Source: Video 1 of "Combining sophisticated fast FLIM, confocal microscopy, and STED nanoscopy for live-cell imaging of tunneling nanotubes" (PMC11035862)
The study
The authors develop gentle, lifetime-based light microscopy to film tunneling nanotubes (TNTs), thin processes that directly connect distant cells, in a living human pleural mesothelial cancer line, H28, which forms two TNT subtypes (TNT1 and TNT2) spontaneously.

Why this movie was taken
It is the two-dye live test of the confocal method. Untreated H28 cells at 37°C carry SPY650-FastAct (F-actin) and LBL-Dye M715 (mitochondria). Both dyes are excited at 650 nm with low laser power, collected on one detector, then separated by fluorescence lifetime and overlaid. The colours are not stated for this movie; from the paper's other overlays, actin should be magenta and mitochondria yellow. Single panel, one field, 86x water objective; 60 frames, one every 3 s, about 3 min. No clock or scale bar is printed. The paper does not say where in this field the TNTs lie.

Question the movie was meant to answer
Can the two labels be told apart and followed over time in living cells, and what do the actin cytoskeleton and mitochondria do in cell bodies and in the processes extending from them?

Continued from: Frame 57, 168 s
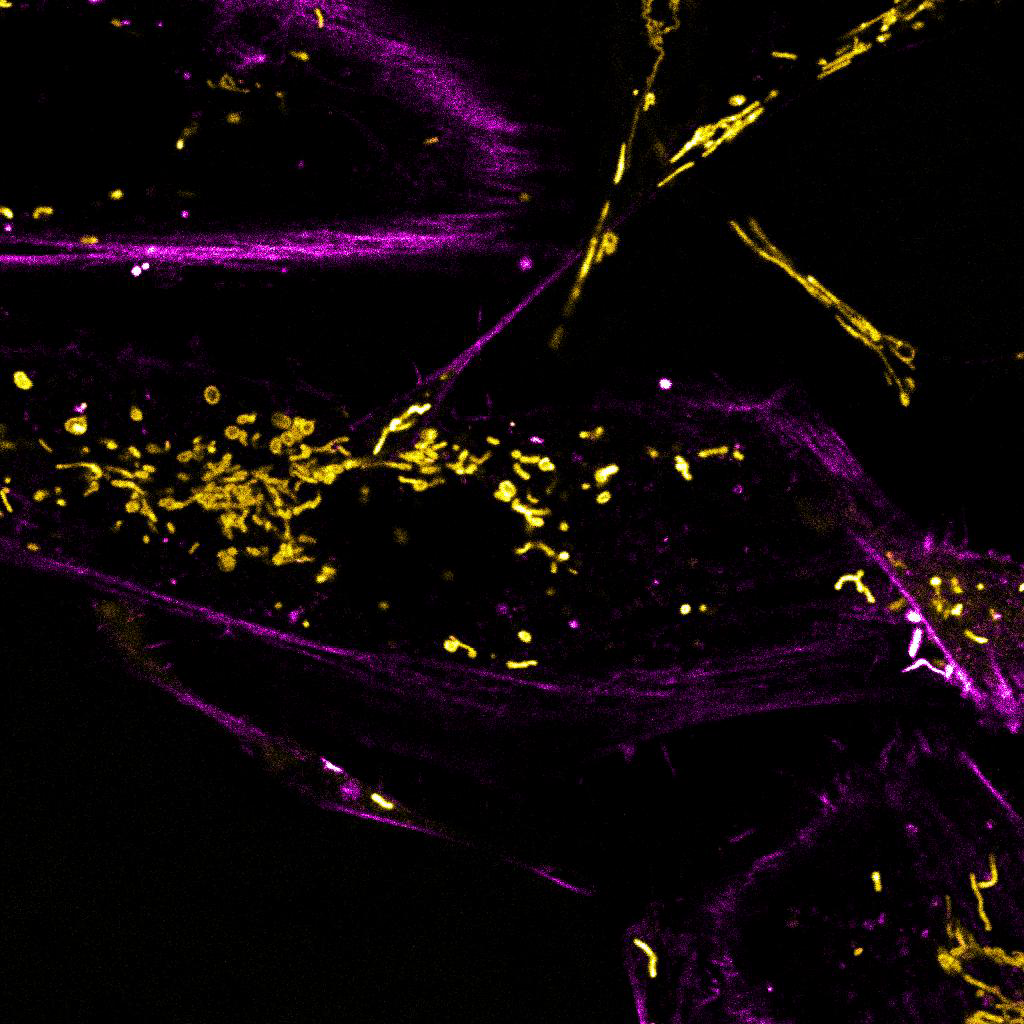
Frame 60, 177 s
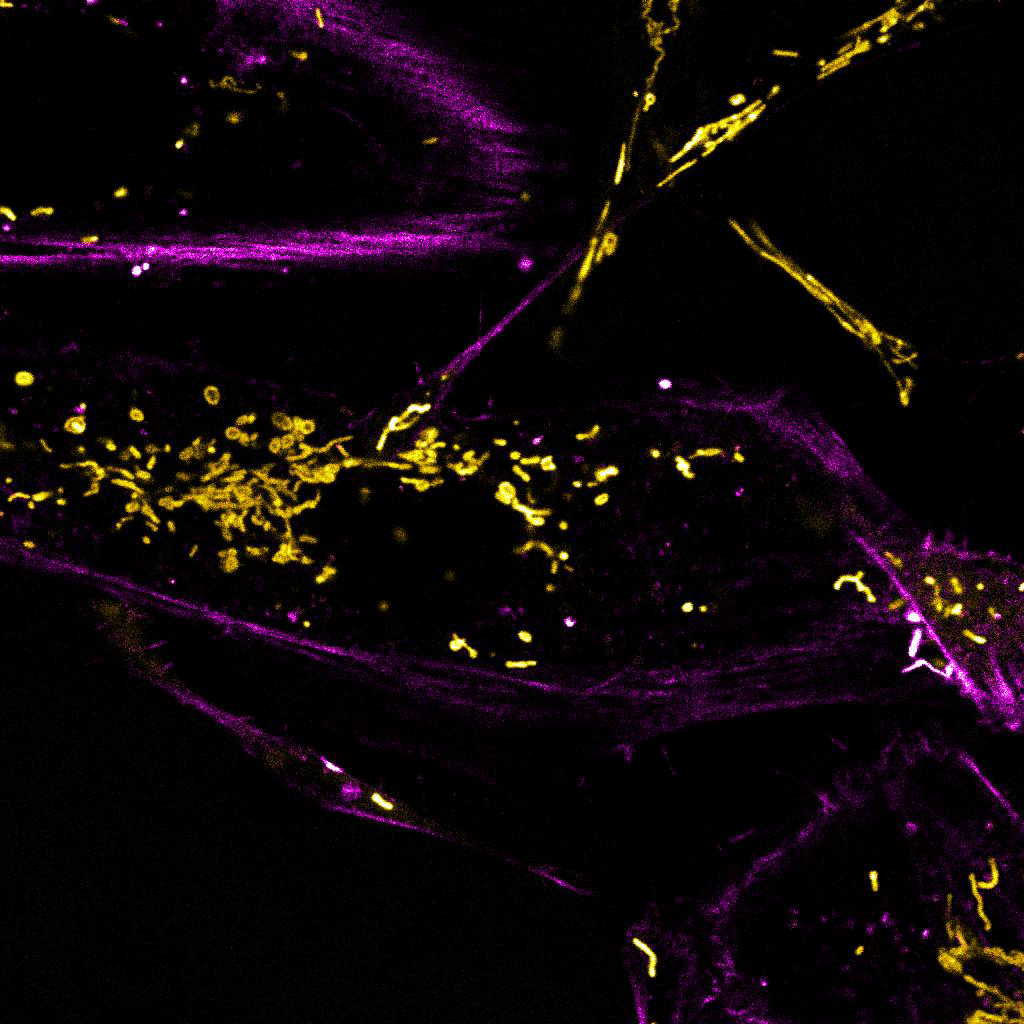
The mitochondria keep bending and realigning locally to the end, while the main actin bundles stay in place. At the end of the central cell beyond the main mitochondrial cluster, an upright strand first hooks at 171 s, then extends sideways by 177 s into a row with the short mitochondria beside it. Motors pulling along a shared, unlabelled microtubule could do this; end-to-end contact does not prove fusion. The short mitochondrion that ran through the upper cell has stopped, as motor detachment or docking would allow.

At the process base, the new side arm lengthens and arcs back beside the shaft, enclosing an open loop by 177 s. The main tip stays short of the straight shaft, while the lower end moves a little toward the root. In the descending extension, the small loop opens into crossed strands, so it too was a passing bend rather than a sealed ring. The front piece of the long organelle beyond the crossing remains separate, still by fission, overlap or an unseen link.

Lifetime separation therefore follows most organelles against actin for 3 min, apart from the persistent dual-signal bodies. No intercellular transfer is visible; this shows mitochondria inside processes, not passage through an open TNT.

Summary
The actin scaffold holds these H28 cells and their processes in shape while mitochondria rearrange within it. Stress fibres and edge bundles keep their positions over 0-177 s, although their FastAct signal fades by about a quarter to a half, probably mainly through bleaching. The exception is the thin lower process, where one stretch loses about 90% of its actin signal, mostly between 36 and 120 s.

Mitochondria mostly bend, shift and realign locally, with little net travel. The branched one at the root of the straight process curls until its tip meets its own side arm at 69-72 s, reopens and recloses, unfolds into the root by 108-117 s, retracts to 138 s and reaches out again at 144-147 s. A side arm then grows from its middle from 159-162 s. Its lower end drifts toward the root by only a few organelle widths. Loose tethering plus intermittent motor pulling on unlabelled microtubules probably explains this. One short mitochondrion in the upper cell makes a directed run of about five of its own lengths in 12 s, ending at 168 s. Mitochondria in the narrow extensions stay mostly elongated, whereas several in the central cell remain rings from 0 to 177 s, so these are not passing bends; they could be swollen or stably curled.

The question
The movie answers this partly. Lifetime clearly separates actin bundles from most mitochondria in every frame shown, and single organelles can be followed, best at the process root. The bodies bright in both signals are saturated and remain unresolved.

In cell bodies, actin bundles persist while mitochondria bend and occasionally travel. In processes, mitochondria align, bend, join and separate: beyond the crossing, a small fragment joins a long organelle at 45-48 s, and a front piece separates at 78 s and stays apart. Fusion and fission are plausible, not proven, in one optical section. Those in the lower process stay nearly in place. The movie does not show that any process is an open TNT or that organelles pass between cells, and three minutes in one section cannot exclude either.

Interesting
1. The forked strand in the upper extension loses nearly two-thirds of its signal by 144 s, spreads into a web at its crotch, and turns from smooth to zigzag between 141 and 144 s, while neighbours keep their brightness. It may buckle under compression, lose membrane potential, or shift in depth; light stress is also possible. In Xenopus melanocytes, microtubules favour elongated mitochondria whereas actin and vimentin increase bending (PMC10008531). Label microtubules, add a potential-sensitive dye, vary the light dose and film z-stacks.

2. Rods carrying both signals, beside the central cell's edge bundle and in the lower process, scarcely move. They could be actin-wrapped or damaged mitochondria, other structures, or mitochondria with altered dye lifetime. Confidence is low. Use single-dye controls, a genetically encoded matrix marker and unsaturated lifetime data.

3. The lower process loses actin signal along one thin stretch, with a faint trace still spanning it, while its mitochondrion remains in the widened part. The loss far exceeds the fading of the bundles, so uniform bleaching cannot explain it; local actin loss before breakage is possible, but drift out of focus is at least as likely. Film z-stacks with membrane and actin labels, and continue long enough to see whether it breaks.

